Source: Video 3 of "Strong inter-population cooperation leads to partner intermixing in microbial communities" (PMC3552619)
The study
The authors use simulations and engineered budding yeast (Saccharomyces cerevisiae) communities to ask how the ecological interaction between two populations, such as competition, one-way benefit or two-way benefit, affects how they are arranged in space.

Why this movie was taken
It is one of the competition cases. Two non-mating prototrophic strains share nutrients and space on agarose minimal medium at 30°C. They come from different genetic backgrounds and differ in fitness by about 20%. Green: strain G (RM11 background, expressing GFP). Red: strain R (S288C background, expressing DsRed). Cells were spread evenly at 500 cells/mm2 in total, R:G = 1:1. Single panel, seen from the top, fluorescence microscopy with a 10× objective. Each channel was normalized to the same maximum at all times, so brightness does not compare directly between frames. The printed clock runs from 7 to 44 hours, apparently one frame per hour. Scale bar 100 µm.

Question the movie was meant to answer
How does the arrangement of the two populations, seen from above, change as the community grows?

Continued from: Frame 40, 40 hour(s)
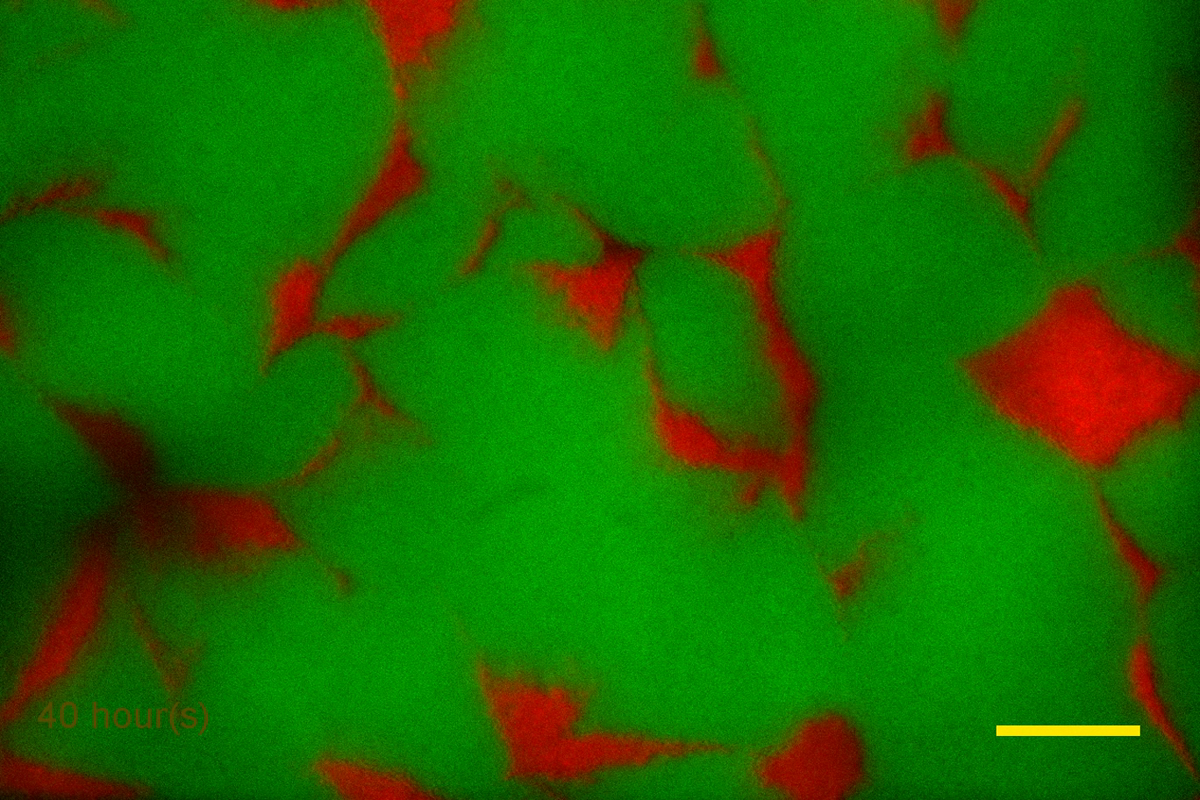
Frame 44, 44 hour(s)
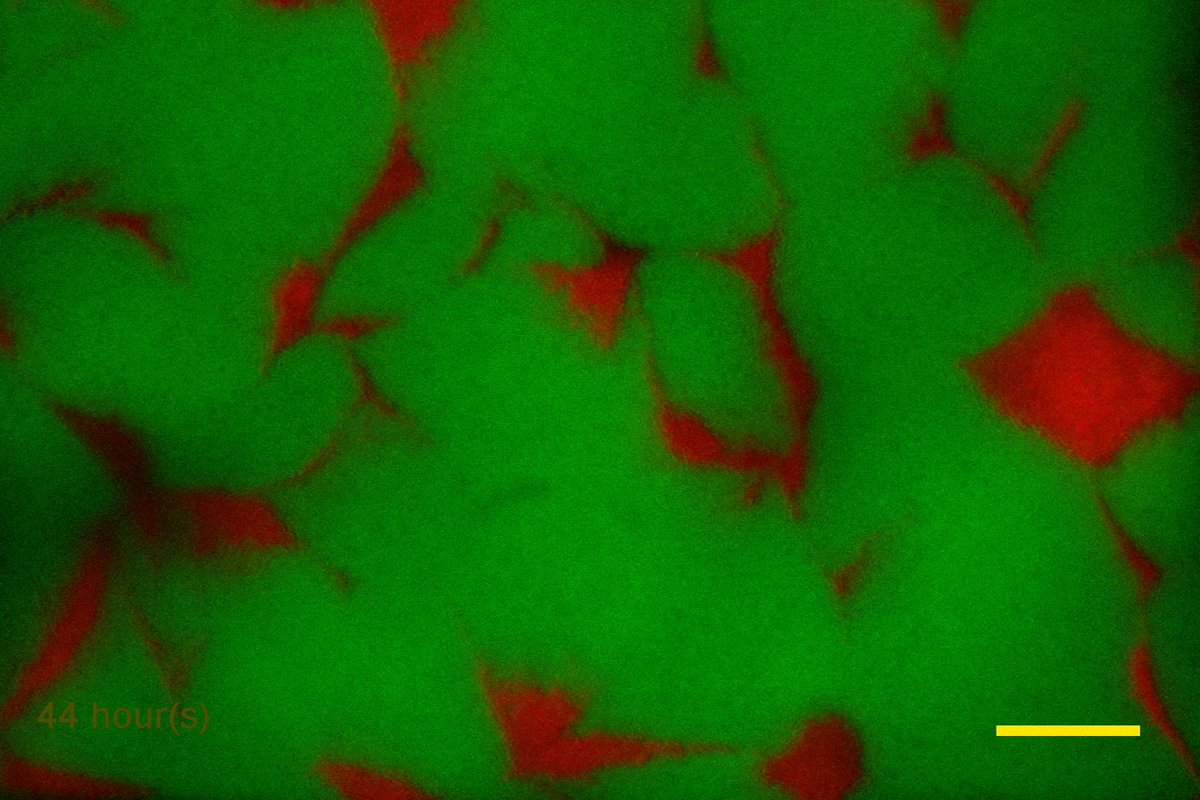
The community has almost stopped rearranging. From 40 to 44 hours the R diamond, the U around the small G colony and even the thinnest R seams keep their neighbours and shift by half a micrometre or less. R still creeps downward, from about 13% to just under 12% of the surface, as its patches draw in by a few micrometres at most. In the far-side cleft the R junction persists while the G beside it edges in slightly at most. Packing and probably nutrient depletion would both produce this slowdown, although upward growth could continue unseen.

DsRed dims by about a quarter in every R patch at once, between 41 and 42 hours, without any border jumping. That points to display scaling or exposure rather than R cells dying or being overgrown.

Seen from above, competition has turned dispersed founders into a segregated mosaic: G dominates the surface, and R survives in confined patches between its mounds. G's faster growth probably set the proportions, while founder position decided where R endured. R buried under G would not be visible here.

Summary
Two prototrophic, non-mating yeast strains share nutrients and agarose. Immotile cells leave daughters beside them, so founders become clonal patches and competition plays out mainly at patch borders.

R starts with more founders in this field, but G overtakes it in covered ground by about 5 hours. Through 12 hours isolated G colonies spread some 15–25% faster per hour than R. Colonies are fusing by 12 hours, and by 17 hours G colonies are smooth mounds, which suggests stacking. From 17 to 25 hours G takes most of the newly filled ground and R becomes concave wedges and slivers, through squeezing, overgrowth or both, while R's gains at open edges balance its losses.

After about 25 hours most patches keep their neighbours, and the largest movements are at remaining gaps. G spans the central gap by about 33 hours, and R patches join across the far-side cleft by 40 hours. With no open ground left to gain, R shrinks slowly from its edges, from about 21% of the surface at 25 hours to 12% at 44. Movement is by then nearly still, probably through packing and nutrient depletion, though upward growth could continue unseen. The slivers' softening at 35 hours was a focus change, and R's late dimming probably display scaling.

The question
Seen from above, dispersed founders become a segregated mosaic: G forms a nearly continuous expanse, and R persists as pockets and seams over about an eighth of the surface. The movie answers this clearly for one field. The first hours show the dispersed start, 17 and 25 hours show fusion and R's confinement, and later hours show a fixed layout in which R keeps thinning. In the equal-fitness companion movie R's share stays near half from 28 to 42 hours, so R's late loss here probably follows from the strain difference. Intermixing is limited to ragged borders and a few speckled contacts.

It answers only partly why G dominates: faster spread is measurable from the first hours, but the strains also differ in background and founder clumping. It cannot show vertical arrangement or true abundance, since R may lie beneath G.

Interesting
1. R lasts best among its own kind. Clustered R founders at 7 hours merge by 17 hours into the patch that becomes the diamond, which at 44 hours covers about the same area as at 20. R slivers between G masses narrow from about 40 to 15 µm. Neighbours may shield interior cells from G. Moderately sure, from one field; test by relating final R area to founder positions across many fields, and section slivers to separate squeezing from burial.

2. G leads early. In the first hour about a third of G founders already show two or more cells, against about an eighth of R, and G colonies then spread faster. RM11 carries an *AMN1* allele that keeps daughters attached, unlike laboratory strains [PMC3153487], so founder clumping may add to the growth advantage. Unsure, because some clusters are simply budding cells; test with sonicated cells or an *AMN1* swap.

3. Patches move away from the broad central G mass. Between 20 and 30 hours a small G colony enclosed by R shifts about 15 µm toward the central gap, while an R patch on the opposite side shifts nearly 10 µm the other way, which rules out drift of the field. Growth pressure probably moves whole patches. Fairly sure; test by tracking embedded beads or sparse marked cells while halting growth locally.

